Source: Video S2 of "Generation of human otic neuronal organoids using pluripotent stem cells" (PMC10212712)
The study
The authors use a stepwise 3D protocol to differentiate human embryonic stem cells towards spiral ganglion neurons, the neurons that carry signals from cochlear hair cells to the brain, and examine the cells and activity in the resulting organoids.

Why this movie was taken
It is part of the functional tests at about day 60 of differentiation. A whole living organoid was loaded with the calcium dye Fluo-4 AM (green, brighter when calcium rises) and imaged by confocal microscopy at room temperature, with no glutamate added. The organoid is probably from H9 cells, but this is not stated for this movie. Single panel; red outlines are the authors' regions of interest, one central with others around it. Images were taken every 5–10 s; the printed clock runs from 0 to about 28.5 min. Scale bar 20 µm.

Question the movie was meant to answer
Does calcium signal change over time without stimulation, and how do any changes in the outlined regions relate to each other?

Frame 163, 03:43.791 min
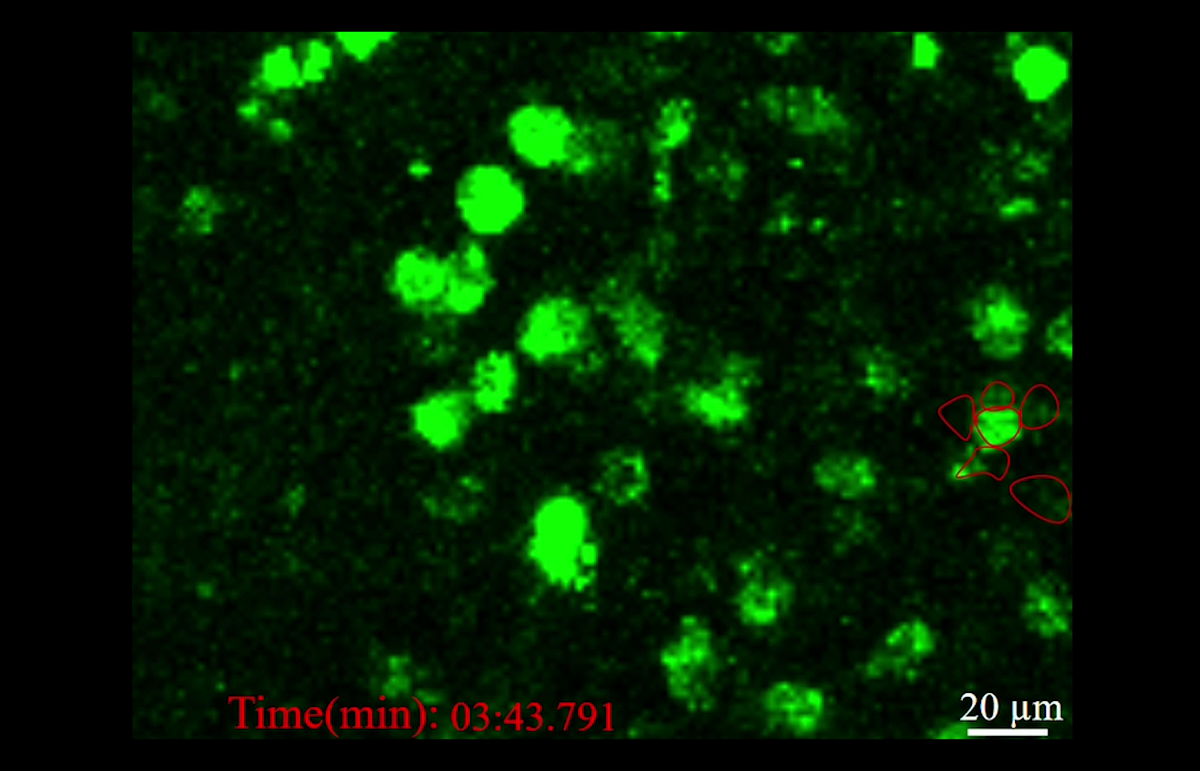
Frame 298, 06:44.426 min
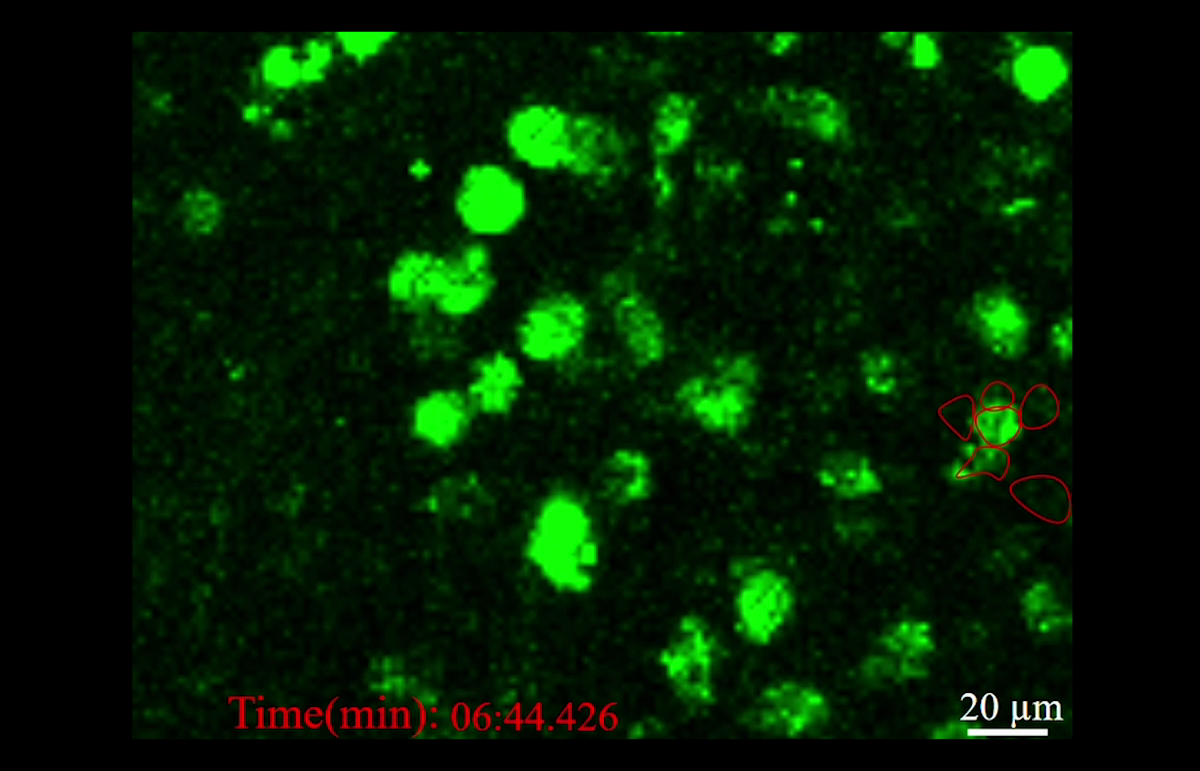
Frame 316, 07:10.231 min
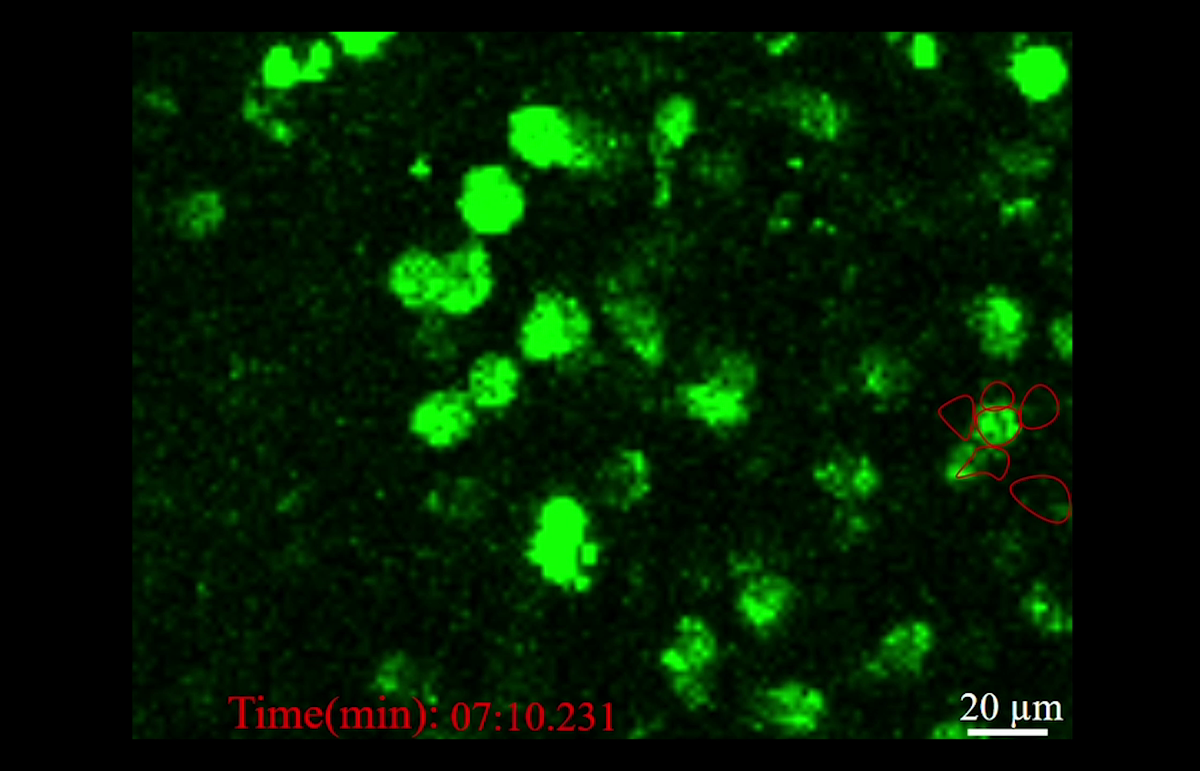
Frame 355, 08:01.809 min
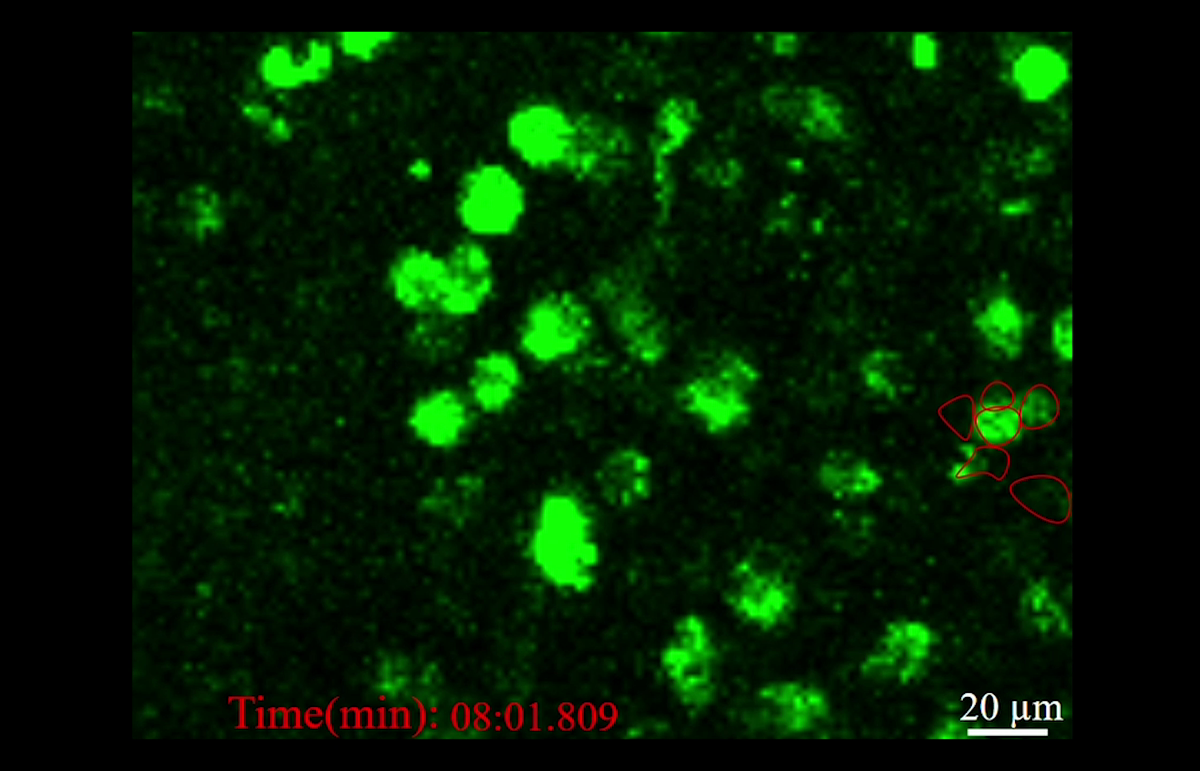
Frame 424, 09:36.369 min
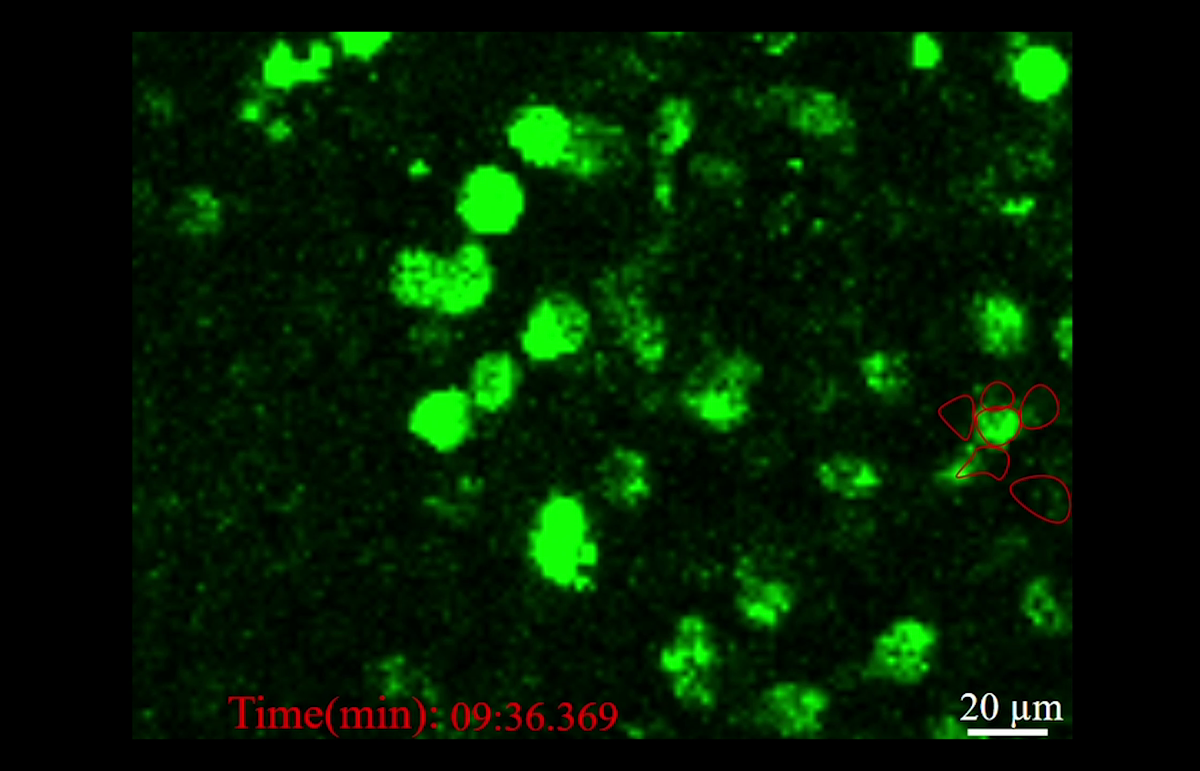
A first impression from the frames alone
Each of the first five central rises has a coincident partner, and the partner changes. Seen: the central cell rises at 1:17 with an unoutlined field-edge soma about 25 µm away, at 4:35 with the lower cell, at 7:44 with the upper-right, at 10:19 with the left and at 13:02 with the upper-right again. Non-participating neighbours stay dim each time. Inference: a one-partner-at-a-time pattern is odd for a gap-junction syncytium, which would recruit neighbours together. It suggests low-probability paracrine triggering, or refractory neighbours taking turns. Only five events, and the outlined cells were chosen by the authors, so selection bias matters.

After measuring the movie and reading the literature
Central organoid cell brightens alongside different neighbours in turn
In one cell cluster of an unstimulated human ear-nerve organoid, each of five early calcium rises in the central cell coincided with a rise in a nearby cell, often a different one each time, a pattern the authors already describe and plot.

The movie follows one bright cell with several cells touching it in an unstimulated day-60 organoid. After removing duplicates there are 200 images, one every 8.6 s.

In this one cluster, 5 of 5 clear rises of the central cell before 13:12 coincide with a rise nearby. The first partner is an unoutlined patch at the field edge, perhaps a cell, perhaps a shape change; the next four are the lower, upper-right, left and again upper-right neighbours.

Several measurements go against the tidy version. A weaker central bump near 0:26 has no clear partner. At the fifth event the upper region brightens too, and the authors' traces show small extra bumps at events 1 and 3. Later, three lower-right rises and one lower rise come without a clear central step in the movie; the central cell is partly clipped by then, but the published trace also lacks a visible peak at the lower-right ones.

Light spill does not explain the early central rises, which are of similar size facing and away from the partner. Chance is unlikely, not excluded: shifting the partner train gives 5.6% with the clipped trace and 1-2% with dim pixels, on cells chosen by the authors after viewing.

The first reader's inference is not supported. Change of partner is expected about one time in three if neighbours join at random (my estimate). One-at-a-time recruitment fails at event 5 and in the authors' drawing. In Video S3, once the small rise shared by all outlines is removed, only 3 of 9 central rises have a stand-out neighbour, though it differs each time. Gap junctions are not excluded and paracrine signalling is untested: there are no blockers or cell markers.

Order is unresolved. An early creep in the partner seemed to lead, but with noise matched the event-1 patch leads at one level, the central cell leads in event 5 at another, and the rest include zero. So neither the authors' arrow from core to periphery nor its reverse is shown.

The source paper already reports the pattern: the core fired to different directions sequentially, with peaks aligned to regions 2, 3, 4 and 3 in Fig 7C, arrows in Fig 7B, and a second cluster in Fig S4c. What is left is the edge patch and the checks. Faster, unclipped recordings of unselected clusters with ATP-receptor and gap-junction blockers would be needed.

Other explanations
1. Chance coincidence plus selection of an active spot: 20%. For: five events, ROIs chosen after viewing; 5 of 71 testable sites had any rise with the strict detector and nearly all lie in the rosette; later neighbour rises without a core step. Against: joint-shift p 0.01-0.06.

2. Optical overlap or lobes of one cell: 15% in S2, likely for much of S3. For: in S3 all four outlines share a small rise at most core events, about 0.36-0.47 of the core's in grey levels. Against in S2: dark neighbours while the core is saturated; even gain across the core.

3. Low-probability paracrine triggering or refractory turn-taking (first reader): 10%. For: one main partner per event at events 2-4. Against: one-at-a-time fails at S2 event 5 and in the authors' drawing of ROIs 3+5 together; in S3 at event 139 bottom and left rise as well (below the halo-test threshold); upper-right joins 2 of 5. Mechanism untested.

4. Local damage or movement: 5%. For: upper-right cell saturated about 8 min, edge patch changes shape. Against: return to baseline.

Gap-junction coupling is not excluded by one-partner events, since patchy or threshold coupling could give them.

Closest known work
PMC10212712 (source, opened): nearest. Same cells, same events 2-5, same changing-neighbour reading. Left as new here: only the unoutlined patch at event 1 and the checks on chance, bleed and onset order.

PMC10564127 (opened at passages): "simultaneous" and "isolated" spontaneous calcium transients in zebrafish DRG satellite glia; same kind of local coincidence, but in vivo glia and no changing partner around one soma.

PMC11024818 (opened at passages): satellite glia around mouse DRG neurons are mostly not time-locked to neurons in naive animals; a caution.

PMC12866767 (opened at passages): human otic neuronal spheroids with calcium activity; the passages returned had no rosette pattern.

PMC10342047 and PMC6484507 (abstracts only): cochlear supporting-cell calcium signalling by ATP and gap junctions; candidate mechanisms, different cells.

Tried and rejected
- Partner-first order from a 3-SD foot (17-34 s, 5 of 5 events): withdrawn. The measure favours the darker trace; with noise matched, most intervals include zero and events 1 and 5 point opposite ways.
- S3 as a clear repeat: narrowed to 3 of 9 after halo subtraction.
- Narrow ROI on the field-edge soma: showed only decline at 1:17; a wider map showed a new patch beside it.
- All-pixel core trace: clipped; replaced by dim pixels.
- Unbiased segmentation: the strict detector missed the left cell; the looser one gave 28 of 131 active sites, many probably noise. Neither is a strong null.
- Partner-to-core bleed in S2: not supported.
- Refractoriness: not testable.
- Duplicate frames, about half of the decoded ones, removed.

